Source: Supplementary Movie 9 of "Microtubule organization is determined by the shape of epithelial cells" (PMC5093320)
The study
The authors image microtubules and cell outlines in epithelia of Drosophila, mainly the epidermis of the embryo, and ask how microtubule organization and cell shape are related. They also build a computer model of microtubule growth inside a cell.

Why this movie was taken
To watch growing microtubule ends near cell borders in the dorsal-lateral epidermis of live embryos. Green is EB1-GFP, which marks growing microtubule plus-ends as moving spots (comets). Red is E-cadherin-mCherry, which marks the cell borders. Spinning disk microscope, single plane, about 2.7 s between frames, 16.2 s per sequence. Scale bar 5 µm. The caption lists three embryos: stage 12 (a), early stage 13 (b) and stage 15 (c). The frames seen show one panel at a time and the first and last fields differ, so the sequences probably play one after another; this and where each begins are unsure. No clock or stage label is visible in those two frames. The caption says arrows and arrowheads mark chosen events; none are visible in those two frames.

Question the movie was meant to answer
What happens to a growing microtubule end when it meets the cell border?

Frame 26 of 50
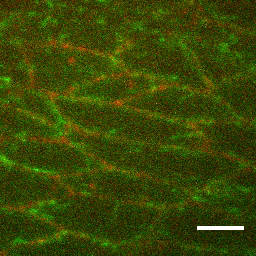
These are epidermal cells of a living fly embryo, joined into a sheet by E-cadherin adherens junctions, with microtubules growing beneath their membranes. EB1 binds the newly added tubulin at a growing plus-end and leaves as that lattice ages, so EB1-GFP marks microtubules that are growing now, not the whole network. In epithelia like this, many microtubules are not anchored at centrosomes, so cell shape can influence their direction. The experiment tests what happens when a tip meets the border: it may stop and shrink (catastrophe), pause, or bend and keep growing along the membrane. A shallow approach should favour bending, and a head-on approach catastrophe.

The cells here are already stretched, roughly 3–4 µm wide and several times longer, with tapered ends, which fits the title card just before this frame: early stage 13, with catastrophe events to be marked. Cells of this epidermis are known to elongate from stage 12 to 15 [PMC7920549]. E-cadherin outlines them unevenly, with denser patches at some contacts and junctions where cells meet. EB1 appears as faint spots inside cells and as streaks lying along the long borders, the clearest at the lower left, as expected if tips grow beside the membrane. One still cannot show their direction or whether they bent on arrival, and neighbouring membranes lie too close to tell which cell owns a border streak.

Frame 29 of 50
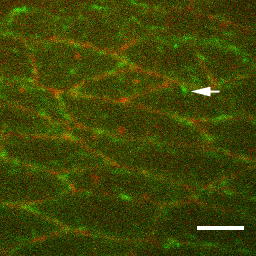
One microtubule seems to be growing across the short axis of its cell, so its tip meets the border close to head-on rather than sliding into line with it. The movie's arrow follows a faint EB1 spot that starts just inside the lower border. By this frame it is a distinct comet just beneath, or touching, the opposite border. That is about 2 µm in 5.4 s, more than the slight tissue drift and equal to roughly 0.35 µm/s, a plausible growth speed. The track leans on the arrow: the comet is barely above noise at first, and a brighter EB1 spot already sat on the upper border one frame earlier, so a second tip could be involved.

EB1 at the tip means it was still adding tubulin on arrival; whether it then stops or bends is not yet visible. Meanwhile, the long EB1 streak on the lower-left border has faded and broken up, so growth there ended or the tips left the plane.

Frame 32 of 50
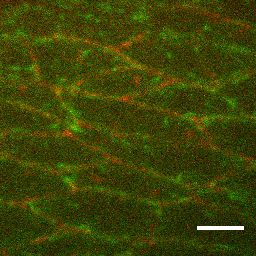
Two microtubules in this cell probably stop growing soon after their tips reach the membrane, the outcome announced by the card before this sequence. The comet that had arrived at the upper border falls within one frame (2.7 s) to weak EB1 that hardly stands out from the rest of that border. The loss is not clean, though: one frame later EB1 brightens about 1 µm to either side of the contact, so a short slide along the membrane, or other tips arriving, cannot be excluded.

A second, newly arrowed tip then meets the lower border in the cell's tapered end. Its short EB1 streak points nearly perpendicular to the membrane, and a spot lies on the border one frame later, about 1 µm on (roughly 0.4 µm/s). It has faded to about background in the current frame. It is too far from the first comet to be the same tip.

EB1 leaves when its binding region at the tip is no longer renewed, so both losses fit catastrophe, probably because the membrane resists a head-on tip and slows tubulin addition. EB1 cannot show shrinkage, however, so a pause remains possible, as does a tip leaving this single plane. EB1 streaks persist elsewhere along long borders, so contact need not end growth everywhere.

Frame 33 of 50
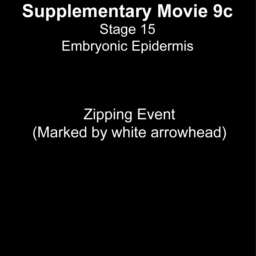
Nothing biological can be read in this interval: a title card separates the sequence that just ended from a stage 15 embryo and a marked "zipping event". The last tip was missing only in the final frame of its sequence, so its catastrophe remains likely but unproven. The panels play in order, and those cells were early stage 13.

"Zipping" is undefined here, but given the movie's question it probably means that a tip bends on contact and keeps growing along the membrane. In plant cells, a similar term describes a microtubule turning alongside another after a shallow encounter, so a bundle beneath the border could also guide the tip. By stage 15, dorsal-lateral epidermal cells are known to be strongly elongated, with microtubules mostly along the long axis. Tips should then meet long borders at shallow angles, favouring zipping. The test is whether EB1 stays on one tip as it turns and advances along the E-cadherin border.

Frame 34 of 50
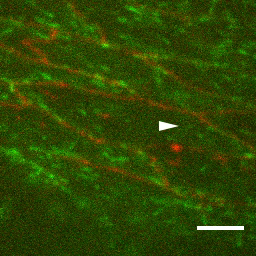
These stage 15 cells have become long and narrow, and their growing microtubules mostly follow that shape. The marked cell is about 3–5 µm across but, if its E-cadherin outline is traced correctly, some 25 µm long. Many EB1 streaks lie roughly along the cells' long axis, several of them on or beside the long borders, which supports the expected alignment. It is not complete: near one upper border a faint streak lies steeply across the axis.

This is the first frame of the sequence, so no comet has a direction yet. The arrowhead points to EB1 signal barely above background inside the cell. If a tip there grows the way the arrowhead points, it would meet the descending border at roughly 30° within a few micrometres. Such an oblique encounter should let the membrane deflect a microtubule instead of stalling it, but contact and turning remain to be seen.

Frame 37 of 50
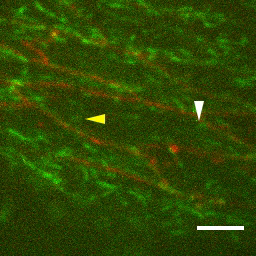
The marked microtubule has now grown up to the long border and still carries EB1 as its tip arrives, so it was still adding tubulin at contact. Its EB1 spot travels almost level while the border descends, so the two meet at roughly 30–40°. Over the last 5.4 s it advances only about 1 µm (roughly 0.2 µm/s), but the E-cadherin borders barely move, so this is probably tip growth rather than tissue drift. The EB1 spot is faint throughout, so the path leans partly on the arrowheads, and these swing round the tip and overstate its travel. No turn has happened yet: the spot lies just under the membrane, near where borders meet, and must move along the border to count as zipping.

A second arrowhead starts one frame before the end and follows a very faint EB1 signal slantwise toward the opposite long border, which it has not reached. If both tracks hold, tips in one cell approach its sides from different directions, despite the largely lengthwise EB1 streaks around them, so alignment is not absolute. Contact angle can then be compared within a single cell.

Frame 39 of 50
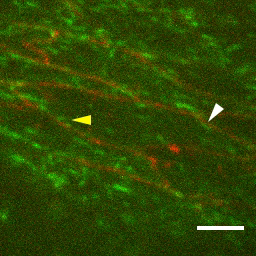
The marked microtubule appears to be turning along the membrane rather than ending growth there, the first sign of zipping in this sequence. One frame after contact, its faint EB1 spot is still beside the upper border and has hardly advanced. By the next, EB1 forms a short streak on the cell's inner side, parallel to E-cadherin and about 0.5 µm further along the border. Retained EB1 means the tip was still adding tubulin; the membrane probably deflects this oblique tip sideways, leaving it room to grow. One frame of turning is slim evidence, and a brighter EB1 streak on the border's other side, probably in the neighbouring cell, could blur into the track.

The second microtubule now reaches the opposite border, with EB1 just inside the membrane after advancing about 1.5 µm in 5.4 s (0.3 µm/s). Its path meets the border at roughly 35–40°, as oblique as the first. Whether it also turns is not yet visible.

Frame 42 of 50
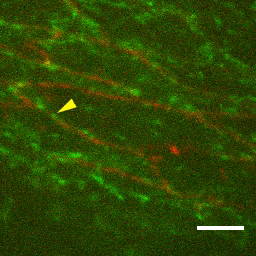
Both marked microtubules now keep EB1 after turning along the membrane, so contact at these oblique angles diverts growth instead of ending it at once. The first tip goes about 1 µm further along the upper border in one frame (roughly 0.35 µm/s), then can no longer be distinguished. It may have undergone catastrophe or left the plane.

The second gives stronger evidence: its EB1 spot stays beside the opposite E-cadherin border and slides about 0.8 µm along it in 5.4 s, then dims and barely moves. That is slower than its approach, perhaps because the membrane resists growth.

Another EB1 spot on this border moves the opposite way, about 2 µm in 8.1 s, so the signal at contact probably included two tips. Its cell of origin is unclear. If zipping is common, it would help align microtubules with the long axis, whichever way they grow. In the cell below, a bright comet grows lengthwise at a similar 0.3 µm/s.

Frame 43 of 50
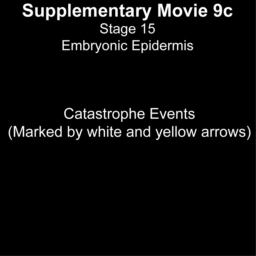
No microtubule can be followed in this interval: a title card ends the zipping sequence and announces catastrophe events, again at stage 15. The second tip's fate stays open, because its EB1 spot was dim but still beside the border when its sequence ended. The early stage 13 panel was arranged the same way, so the two tips that faded at the membrane there are the authors' catastrophe examples, which strengthens that reading without proving it.

The card does mean that zipping is not the only outcome in strongly elongated cells. Contact angle is the likely deciding factor: the zipping tips met the border at roughly 30–40°, so tips that stop should arrive more steeply. Such encounters could remove misaligned microtubules while zipping keeps others near the long axis. The test is whether EB1 disappears soon after contact without sliding along E-cadherin, and at what angle.

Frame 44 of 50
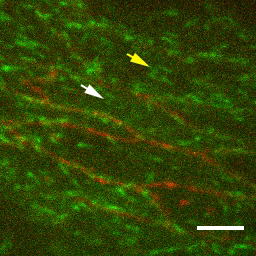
Two marked microtubules are probably still growing inside these stage 15 cells, well short of any membrane, so no catastrophe has happened yet. Just ahead of each arrow lies a faint EB1 signal. The one at the white arrow is barely above background, about 1.5–2 µm from the long E-cadherin border below it. The one at the yellow arrow is a little clearer, about 2.5–3 µm from the nearest border that can be traced. E-cadherin is too weak around it to tell which cell owns it or which membrane it will meet.

The two arrows share one angle, so they may simply point at the tips and not show growth direction; contact angle must come from later positions. Most EB1 streaks again run roughly lengthwise. The E-cadherin outlines are those of the zipping sequence displaced by about 4 µm, so this is the same patch of cells, although the newly marked tips lie in other cells than the one that zipped. That leaves local encounter geometry, not developmental age, as the likelier difference.

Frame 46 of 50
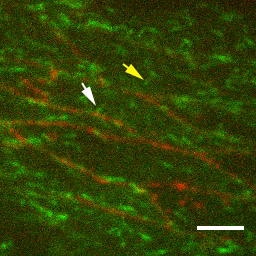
Both marked microtubules are growing toward long membranes more steeply than the zipping tips did, and neither has visibly undergone catastrophe. The first tip's faint EB1 spot is now just inside, or touching, the E-cadherin border below it after moving about 0.8 µm in the last 2.7 s (0.3 µm/s), at roughly 55–60° to the membrane; before that it was too faint to place well.

The second also moves about 0.8 µm in the last 2.7 s, almost perpendicular to the next border, which E-cadherin now traces better, and still has about 1 µm to go. Another EB1 spot stays behind where this track began, so its starting point is uncertain. That border probably separates the two tips into neighbouring cells. The borders shift little, so tissue drift does not explain the motion, though both EB1 signals are faint and the tracks lean on the arrows.

The angles fit the expected rule: a steep tip has little sideways room, so the membrane should push back against growth rather than deflect it. The test is whether EB1 now disappears without sliding along E-cadherin.

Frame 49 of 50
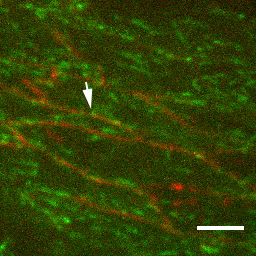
Both marked microtubules now probably stop growing at the membrane, as expected for catastrophe. The first tip brightens with EB1 right on the E-cadherin border, stays there with little change for another 2.7 s, then fades to little more than background. Its EB1 cap therefore outlasts the advance briefly: a stalled tip probably loses EB1 as its newest lattice ages without replacement. No spot slides away, and the EB1 patch further along this border was already there before contact.

The second tip covers its last micrometre in 2.7 s (roughly 0.4 µm/s), touches the next border, is barely visible one frame later, and then cannot be distinguished. Its arrow is also gone.

These steep encounters fit the angle rule, but two faint tracks cannot establish it, and EB1 loss does not show shrinkage or exclude a tip leaving the plane. Lengthwise EB1 streaks persist nearby, so growth ends locally rather than across the tissue. Stopping steep tips while diverting oblique ones would reinforce alignment with the long axis.

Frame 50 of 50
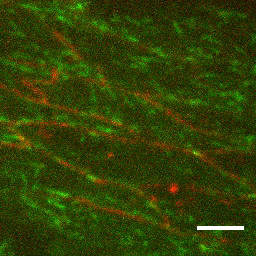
The first marked microtubule has lost still more of its EB1 at the membrane, which strengthens the case that its growth ended there. Only a trace remains at its contact point, no stronger than the border showed before the tip arrived, and its arrow is gone. The EB1 patch further along that border lies about 2.5 µm away and was already present, so the tip is unlikely to have slid there in 2.7 s.

EB1 streaks persist in the narrow cell just below and beside other long borders, so neither bleaching nor a tissue-wide stop explains the loss. On the lower border, one streak fades while EB1 brightens about 3.5 µm away, where a dimmer streak already lay; that is too far for one tip at these speeds, so these are probably different microtubules.

The movie therefore shows both outcomes in stage 15 epidermis: oblique tips keep EB1 while turning, and steeper tips lose it. With so few faint tracks, contact angle remains the likely cause, and shrinkage itself is never seen.

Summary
In this epidermal sheet, microtubules grow beneath membranes joined by E-cadherin, and EB1 reports which tips are still adding tubulin. In the early stage 13 cells (frames 26–32, 16.2 s), one tip reached a border by 5.4 s and a second tip arrived later. EB1 at each contact fell close to background within about one frame, though EB1 then brightened beside the first contact.

In stage 15 cells (frames 34–42, about 21.6 s at 2.7 s per frame), one tip reached a long border by 8.1 s and was turning by 13.5 s. A second reached the opposite border at about 13.5 s, then slid along it. Both had arrived obliquely.

In the last sequence (frames 44–50, 16.2 s), two steeper tips arrived at about 5–8 s and lost most of their EB1 by about 13–16 s. Growth speeds were mostly 0.2–0.4 µm/s with the caption's 5 µm scale bar; the movie's opening card says 2.5 µm, which would halve every length and speed. Cell sizes match the group's other movie of this tissue at 5 µm, so I keep that value, but the typical published speed for this tissue, 0.15 µm/s [PMC7920549], does not settle it. A narrow cell probably aligns microtubules by diverting oblique tips and stopping steep ones, while EB1 streaks elsewhere stay mostly lengthwise.

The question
A growing tip that meets the border can either turn and keep growing along the membrane, or stop. The movie answers this partly. Turning is supported by frames 37–42, where EB1 stays with two tips after contact at roughly 30–40°. Stopping is supported by frames 46–50, where EB1 fades after contact at roughly 55–60° and nearly 90°, and more weakly by frames 29–32, at roughly 70–80°.

Contact angle is the likely deciding factor, and the opening card itself calls the outcomes angle-dependent. A later model of this epidermis uses the same rule: the chance of zipping along the boundary falls as the angle rises to a critical value, and other tips depolymerise [PMC7920549]. Here, though, the tracks are few, faint and chosen by the authors, and the angles are uncertain by about 10°. EB1 cannot show shrinkage, so catastrophe, a long pause and leaving the plane are not fully separated. The earlier panels also mark zipping and catastrophe events at stage 12 and zipping at early stage 13, so neither outcome belongs to one stage, but I have not followed those tips.

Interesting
First, both outcomes occur in the same patch of stage 15 cells: the E-cadherin outlines of frames 34–42 recur in frames 44–50, displaced by about 4 µm. The tips that stopped lie in other cells than the one that zipped, and the order of the two recordings is unknown. This argues for local geometry over age or embryo. I am confident of the match; scoring all contacts by angle in the uncropped recording would test the cause.

Second, EB1 spots moved in opposite directions along one border (frames 39–42), separating from nearly the same point. Zipping may align microtubules without giving them a common polarity. I am fairly sure of the motion, but not that one cell owns both tips. Labelling EB1 in single cells would settle that.

Third, one bright E-cadherin patch lasts through both stage 15 sequences, but it appears drawn out along its border in some frames and rounder in others. It goes both ways, so it is no lasting change; it could be clustering, endocytosis or small focus shifts. My confidence is low; fast z-stacks with an endocytic marker, with and without dynamin block, would help.

